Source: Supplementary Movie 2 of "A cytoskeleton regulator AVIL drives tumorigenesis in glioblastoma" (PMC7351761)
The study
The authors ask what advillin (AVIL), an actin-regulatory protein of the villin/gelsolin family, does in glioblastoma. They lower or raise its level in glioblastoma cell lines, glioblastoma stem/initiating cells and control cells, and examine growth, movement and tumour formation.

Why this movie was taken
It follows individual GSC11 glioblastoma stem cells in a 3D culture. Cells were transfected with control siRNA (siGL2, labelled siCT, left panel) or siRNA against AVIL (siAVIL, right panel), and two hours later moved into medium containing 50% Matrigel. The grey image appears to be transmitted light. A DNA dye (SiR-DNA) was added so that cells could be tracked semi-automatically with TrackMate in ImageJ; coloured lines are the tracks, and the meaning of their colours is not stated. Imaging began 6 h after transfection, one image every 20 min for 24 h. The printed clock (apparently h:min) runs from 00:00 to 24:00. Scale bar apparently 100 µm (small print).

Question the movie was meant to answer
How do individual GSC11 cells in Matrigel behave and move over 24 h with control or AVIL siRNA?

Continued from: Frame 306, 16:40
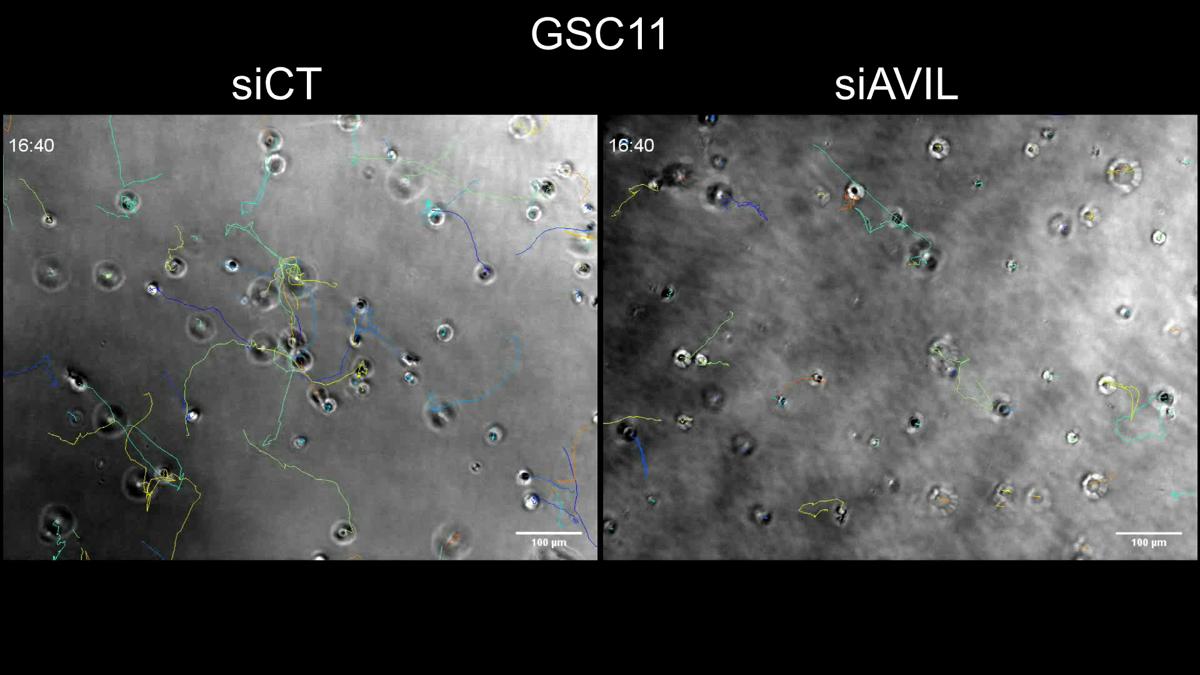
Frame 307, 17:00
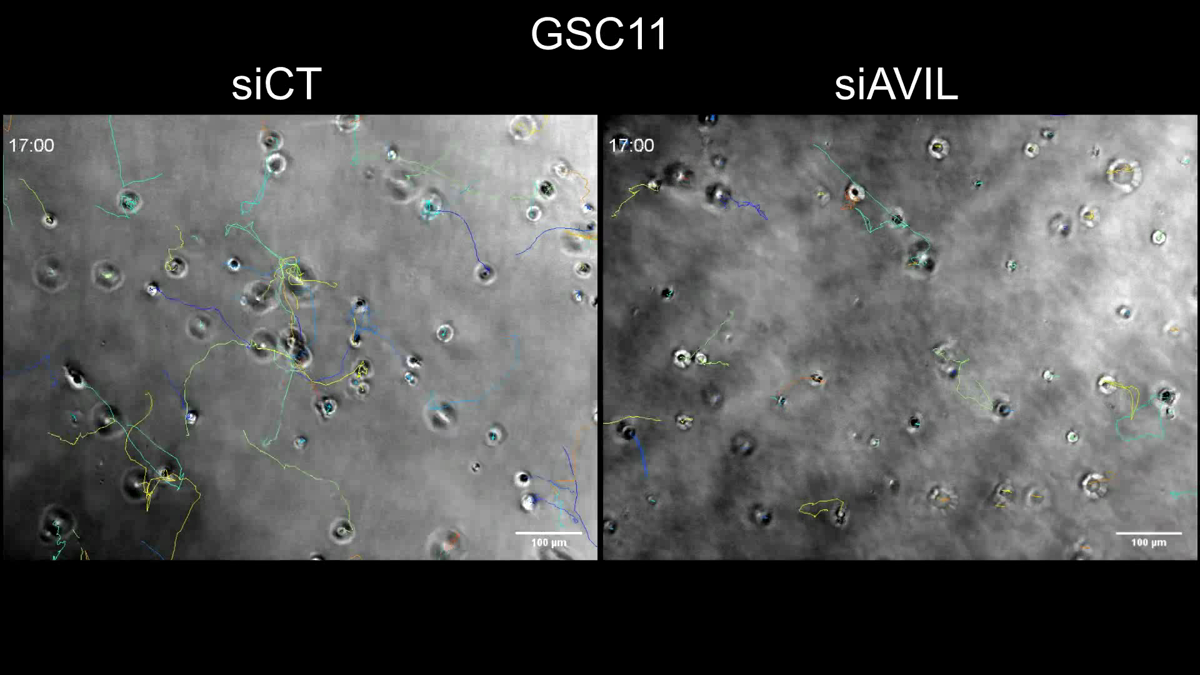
Control GSC11 cells make another round of short moves. The spindle that left the central group advances about 20 µm and lies against the round cell ahead of it by 17:00. The round cell stays exactly where it was, so contact has not stopped the mover or displaced its neighbour. In the upper right of the field, a resting cell shifts about 15 µm in 20 min, back over ground its tangled track has already covered. Its crisp outline also broadens, so it has probably changed depth, and the true displacement may be larger than the flat track shows. Retracing would be easier through gel a cell has already loosened, though that is a guess. The elongated cell right of centre gains a further 5 to 10 µm and shortens, as when the rear catches up with the front.

With siAVIL, at about 23 h after transfection, most cells hold position, including the crawler near the bottom. The blurred cell left of the right-hand group again looks different without clear sideways travel, so reshaping or vertical movement remains possible. Two or three active control cells over a single step do not strengthen the case for an advillin effect.

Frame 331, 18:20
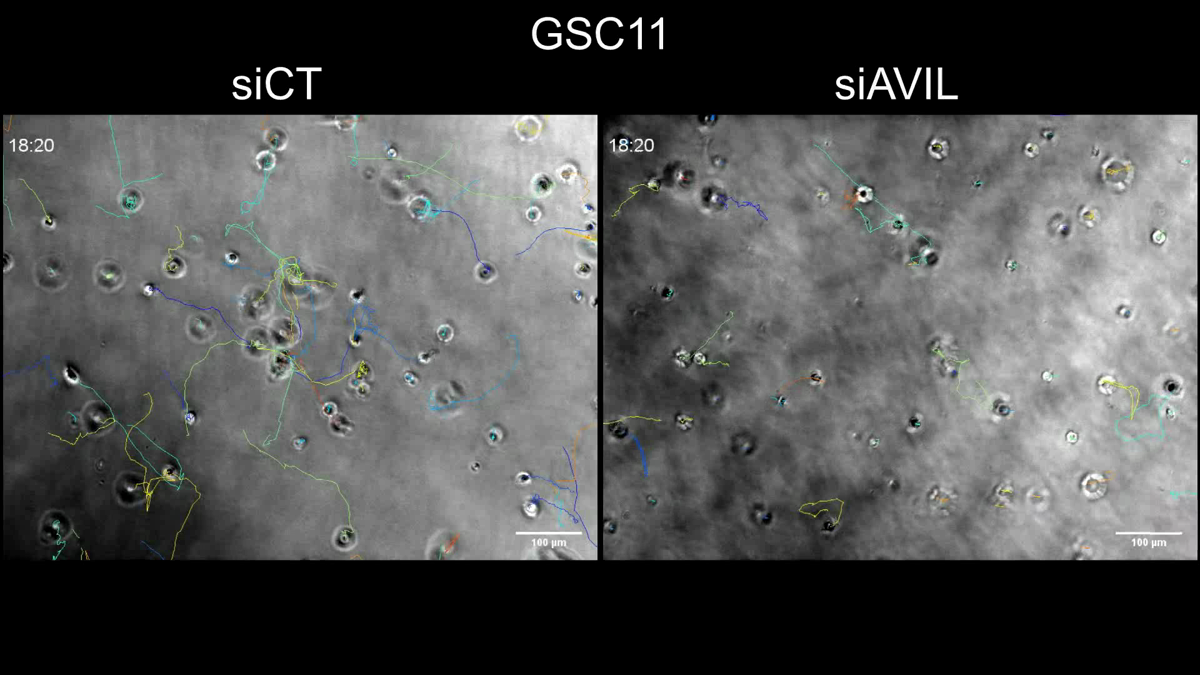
Control GSC11 cells are slipping past one another rather than stopping on contact. Below and right of the central group, the spindle that lay against a round cell at 17:00 works around it: it overlaps the round cell at 17:20, shows as a second lobe at 17:40, and is a separate elongated body about 25-30 µm beyond by 18:20. The round cell holds its place throughout, so this is one cell passing a neighbour, not a division. In the central group, the dark elongated cell gives way to more rounded bodies, as if it had shortened and shifted by roughly 25 µm. A blurred cell right of centre moves about 30 µm, mostly after 18:00, so resting cells are still starting to move.

With siAVIL, about 24 h after transfection, the crawler near the bottom resumes, stretching and moving about 20 µm. The upper cell of the right-edge pair pulls about 12 µm away from its partner, so their contact is loosening. Most others stay put. Protrusion and traction therefore persist in some treated cells, although their steps remain short.

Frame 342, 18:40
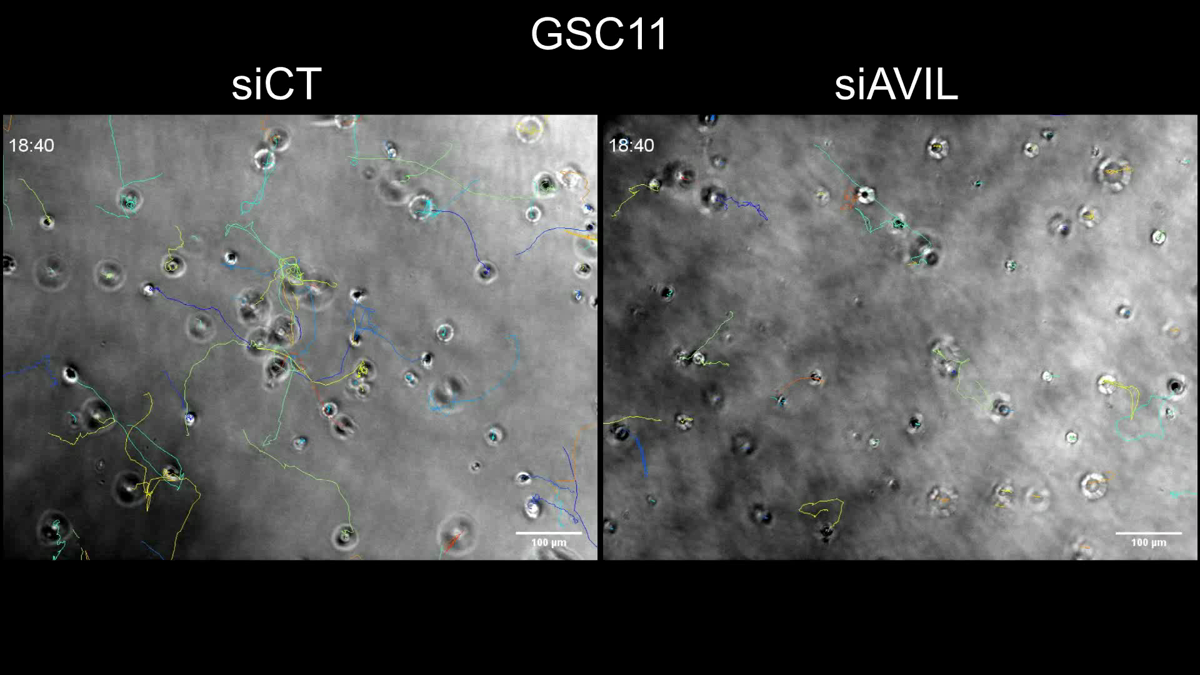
Control GSC11 cells continue their local rearrangement, with no long excursion in this 20 min step. The lowest cell of the central group puts out a thin process and shifts by roughly 15 µm away from the other bodies, probably pushing outward along the cluster edge. Below and right of it, the spindle that passed a round cell edges a few micrometres farther on, so its front is still active after the contact. A blurred cell at the bottom edge swings back about 25 µm into fuller view. In the preceding images it has rocked to and fro along the same line, so this looks like one stroke of a repeated reversal of polarity rather than a new course, although a change in depth may add to it.

With siAVIL, the upper cell of the right-edge pair gains only about 5 µm while its partner stays put, consistent with contact slowly loosening. The crawler near the bottom shortens and shifts by roughly 10 µm, as if the rear were catching up. Most others hold position. With both groups making short steps, this interval adds little about advillin.

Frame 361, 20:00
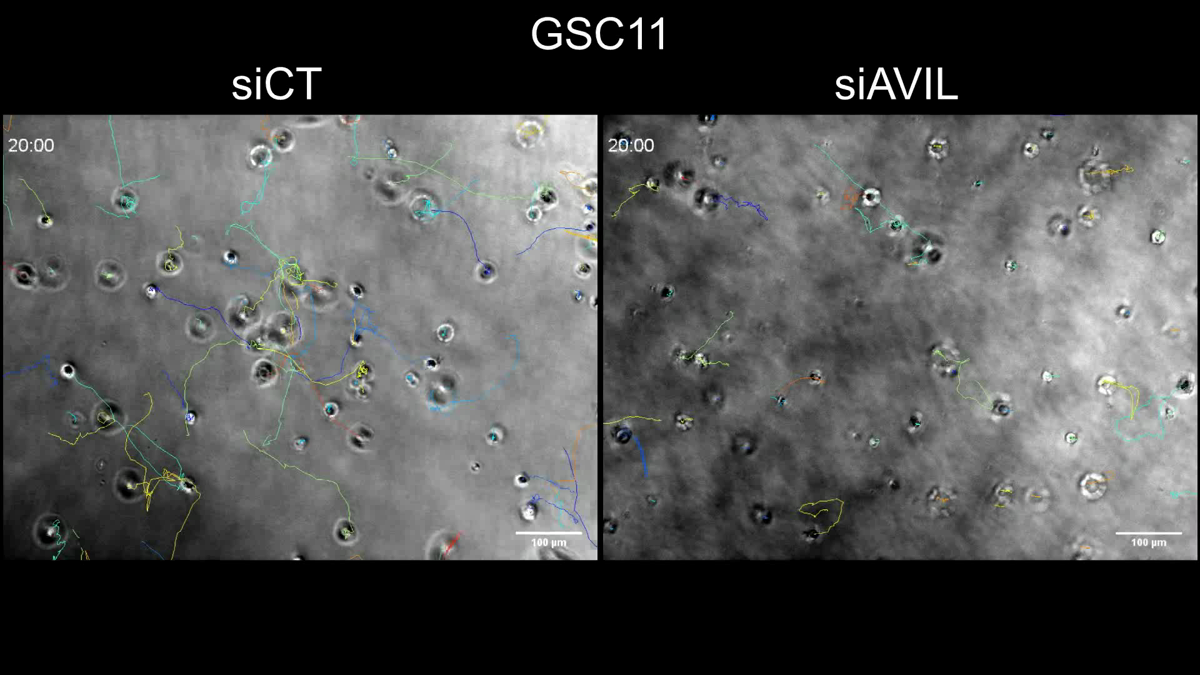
Several control GSC11 cells start crawling again, each by a modest step of roughly 30 µm. At the lower left, a resting cell stretches along the gel and pulls away from its neighbours, mostly after 19:20. A cell at the left edge crawls up to a blurred neighbour. The spindle that had passed the round cell keeps going until it is about 60 µm beyond, while the round cell hardly moves. The blurred cell at the bottom edge reverses several times, moving about 25 to 35 µm each way along one line. Elongated glioma cells on narrow tracks can oscillate by actomyosin contraction in other work (PMC3972233), so this cell may be shuttling in a channel, though its blur allows some movement in depth.

With siAVIL, about 26 h after transfection, the large halo-ringed cell at the upper right also advances roughly 30 µm, mainly after 19:20. The bottom crawler and the upper cell of the right-edge pair shift by only 10-15 µm, while most others hold position without obvious break-up. Treated cells can therefore still generate traction. Fewer of them move, which fits impaired initiation of polarized protrusion but does not prove it.

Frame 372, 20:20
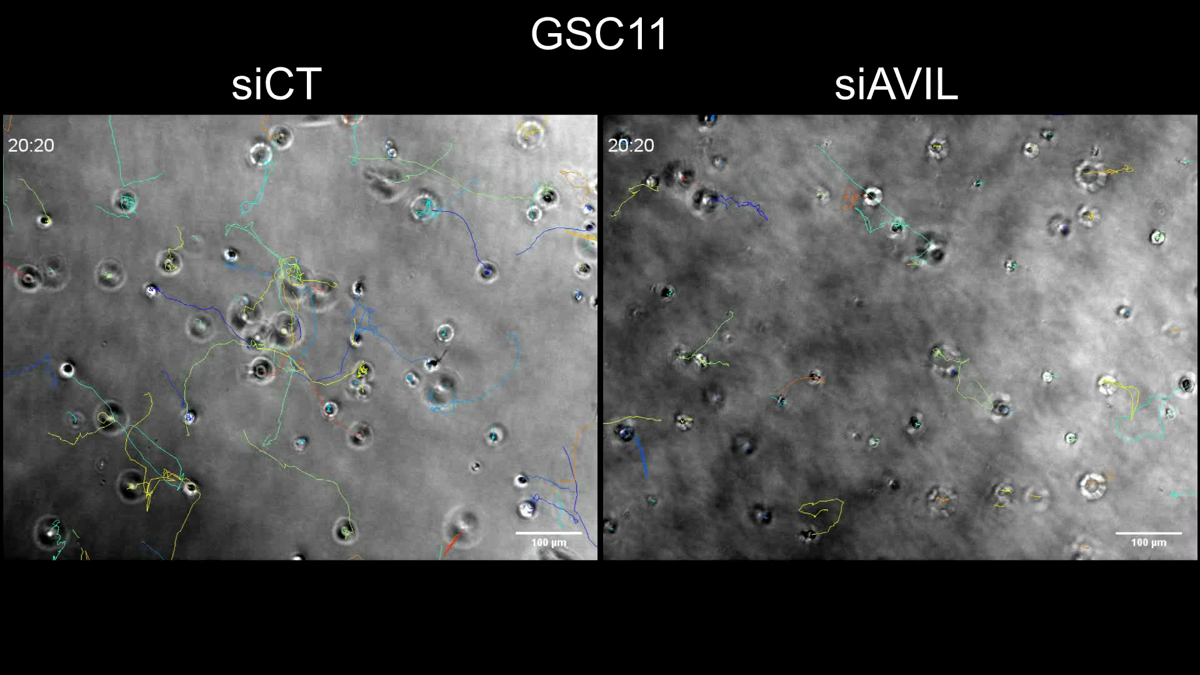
One control GSC11 cell makes another fast stroke. The blurred cell at the bottom edge moves 35-40 µm in this single 20 min step, back to where it stood at 19:40. This continues its to-and-fro along one line rather than opening a new path, so front and rear probably keep swapping. Alternating actomyosin contraction in an already opened channel could do this, although its blur leaves some movement in depth possible.

Right of centre, another control cell now shows a thin dark process pointing at a round neighbour while its body stays put. This looks like the protrusion phase before a pull, and the next frames can test whether the body follows. The spindle that had passed the round cell becomes more compact, so its crawl may be pausing.

With siAVIL, the halo-ringed cell at the upper right shifts only about 10 µm and the others hold position, intact. The contrast in this step rests on one or two control cells, so it adds only weak support for impaired protrusion or traction.

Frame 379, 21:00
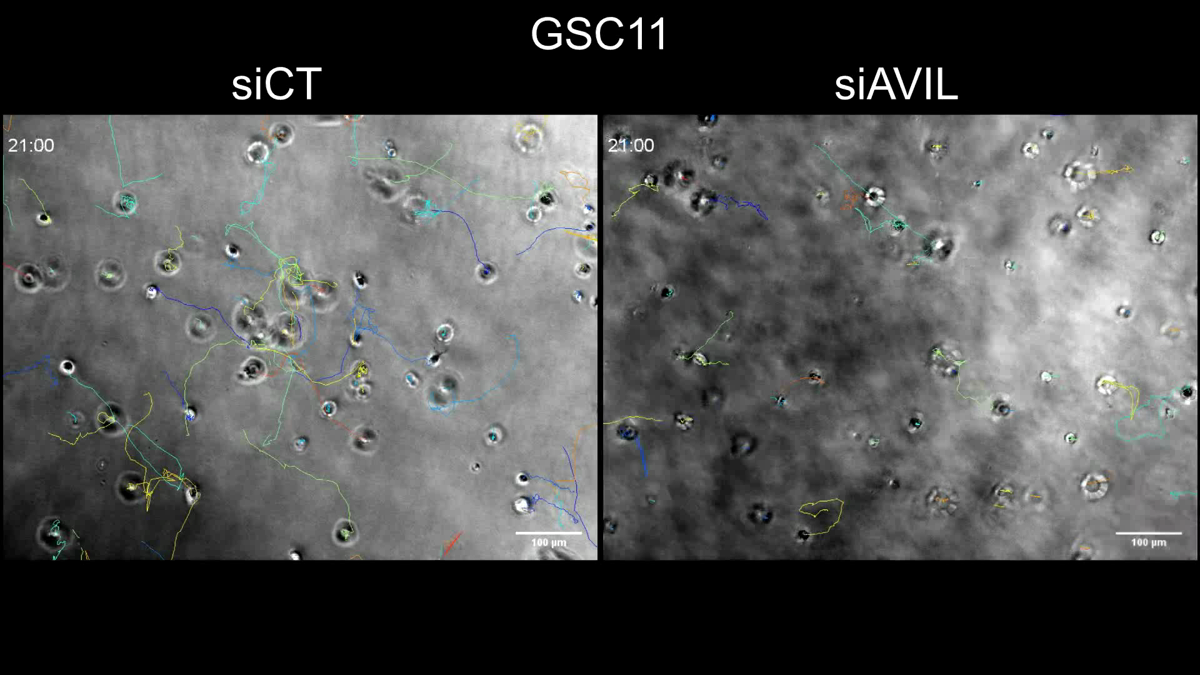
GSC11 control cells are mostly between pulls, adjusting their shape and grip with only short steps. The cell that had pointed a process at a round neighbour keeps that process, but its body advances only a few micrometres, so the protrusion has not yet become an effective pull. The lowest cell of the central group turns from round to tapered and shifts by roughly 10 µm, a possible start of polarization. The rocking cell at the bottom edge swings back again by 20:40, when it is cut by the edge of the field, and is gone by 21:00. It most probably crawled out of view along the line it had been shuttling on, so its disappearance is not evidence of death.

With siAVIL, about 27 h after transfection, the halo-ringed cell creeps another 10-15 µm along its course, and the formerly fast cell shifts by about 10 µm, mainly after 20:40. The tone of this panel changes in the same step, so the altered halos need not mean reshaping. Most others stay put and intact. Both groups are quiet here, so this interval adds little about advillin.

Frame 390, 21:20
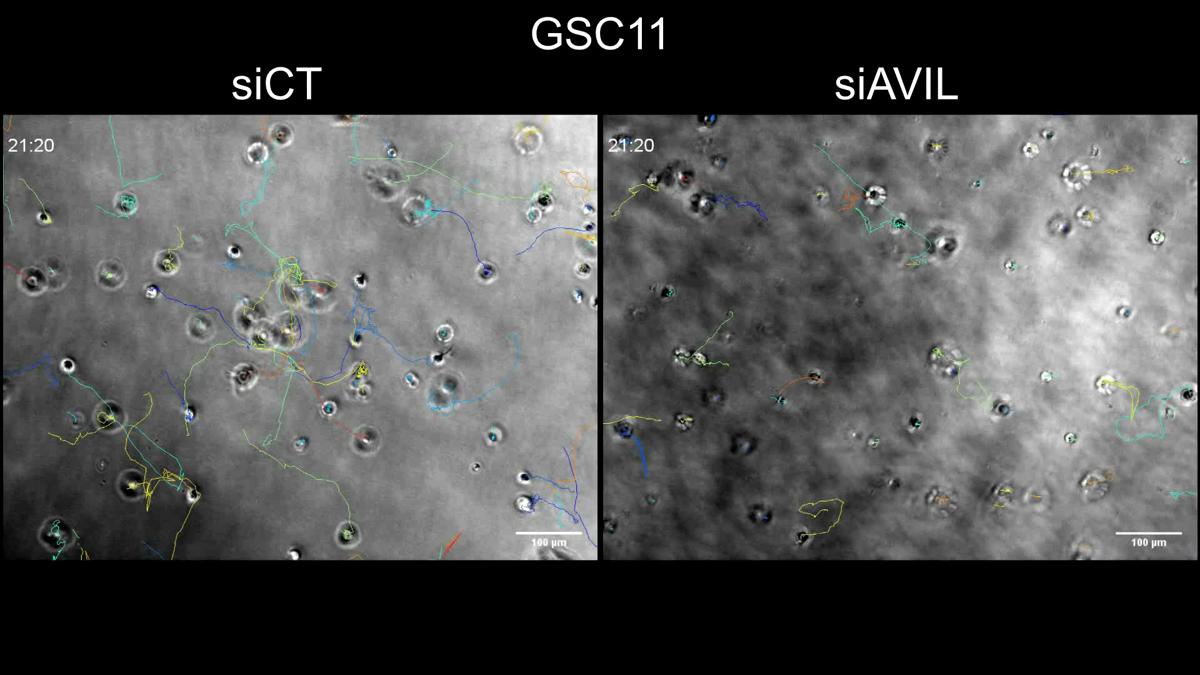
The lowest control GSC11 cell of the central group completes a short pull. Tapered at 21:00, it now sits about 15 µm farther from the cluster and is rounder and more irregular. This supports the polarization suspected last time, with the rear probably contracting as the cell let go of its neighbours. The cell with the process right of centre gains at most 5-10 µm toward its round neighbour, so traction along that process remains weak. At the left edge, the crawler that had approached a blurred neighbour makes only a similar small adjustment, and most other control cells rest.

With siAVIL, about 27 h after transfection, the halo-ringed and formerly fast cells shift by no more than about 10 µm. The others hold position without obvious break-up. Quiet intervals occur in both groups, so one active control cell adds little evidence that advillin loss impairs protrusion or traction.

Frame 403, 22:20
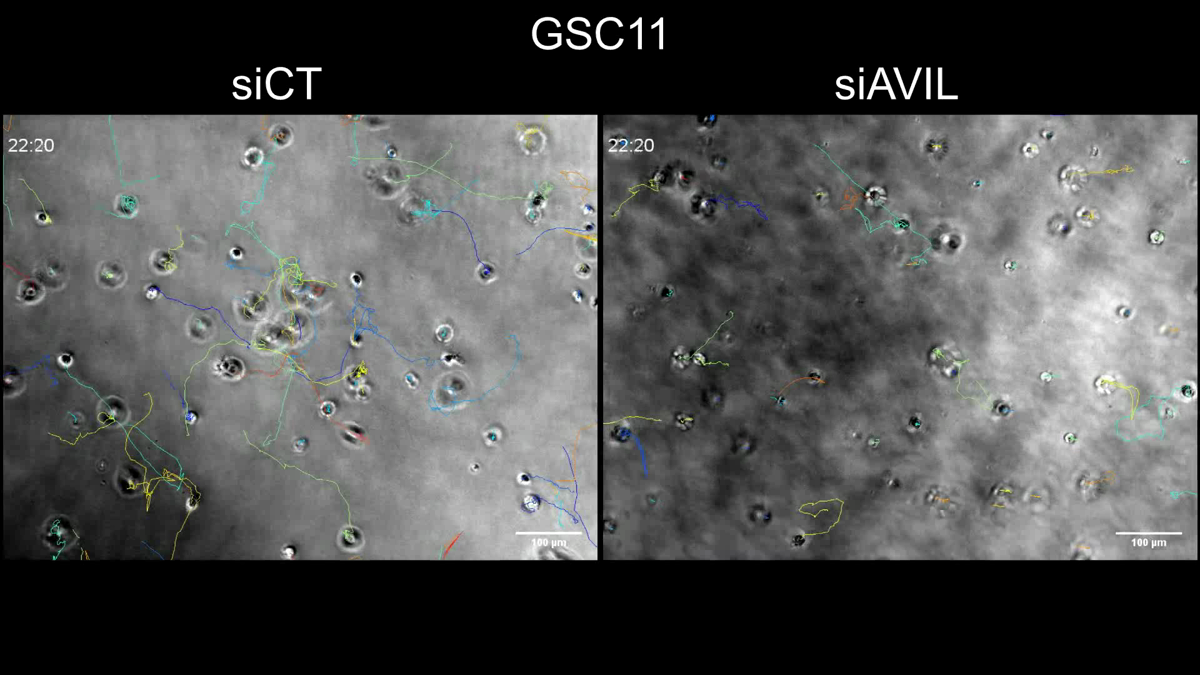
Two control GSC11 cells show different ways of crawling here. The lowest cell of the central group moves steadily, about 25 µm over the hour, travelling sideways along the cluster edge while staying rounded. Its release from neighbours has therefore become real travel. The cell that had slid past a round neighbour stays round until 22:00, then within 20 min becomes a spindle and shifts about 20 µm back toward that neighbour. Its crawl was only paused, and it can re-polarize in the opposite direction, along the line it came by, perhaps through gel it had already loosened.

The control cell with the process right of centre swings it away from the round neighbour and moves its body roughly 10-15 µm. Its front has probably re-formed on a better grip rather than tracking that neighbour. At the left edge, a further control cell crawls into view.

With siAVIL, about 28 h after transfection, the halo-ringed cell, the formerly fast cell and the bottom crawler shift only about 5 µm, and the rest stay intact. This fits weaker initiation of polarized movement, though an hour with a few active control cells is modest evidence.

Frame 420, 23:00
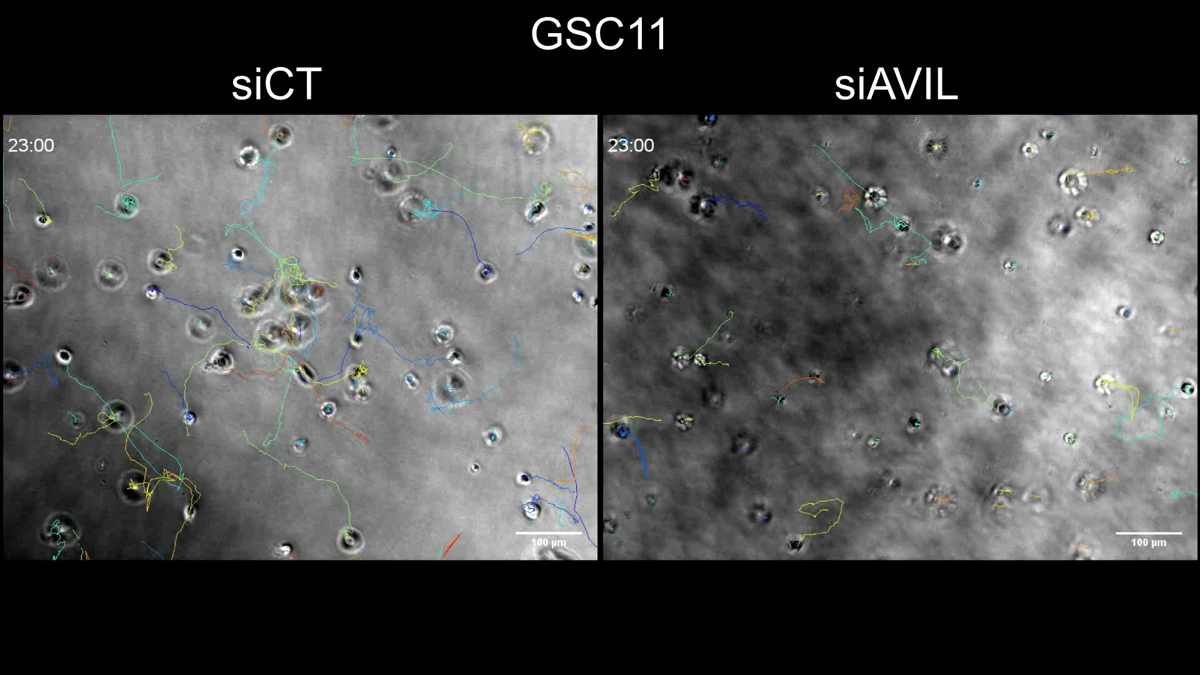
One control GSC11 cell makes the most striking excursion of this interval. The spindle that had turned back toward the round cell it once passed reaches it by 22:40, when the two overlap. By 23:00 an elongated cell of the same form lies about 65 µm beyond, at the lower edge of the central group, back where the spindle first came out. The round cell is unchanged in place before, during and after, so the spindle most probably slid past it again rather than handing off. It then covered roughly 110 µm in 40 min along its own earlier path, supporting the earlier reading of reversed polarity. Such speed suggests strong traction and low resistance, perhaps along a loosened path in the gel.

The lowest cell of the central group continues sideways by about 15 µm and becomes more tapered.

With siAVIL, about 29 h after transfection, the halo-ringed cell shifts only about 5 µm and most others hold position, intact. This fits fewer fast pulls after knockdown, but the contrast here rests largely on one control cell.

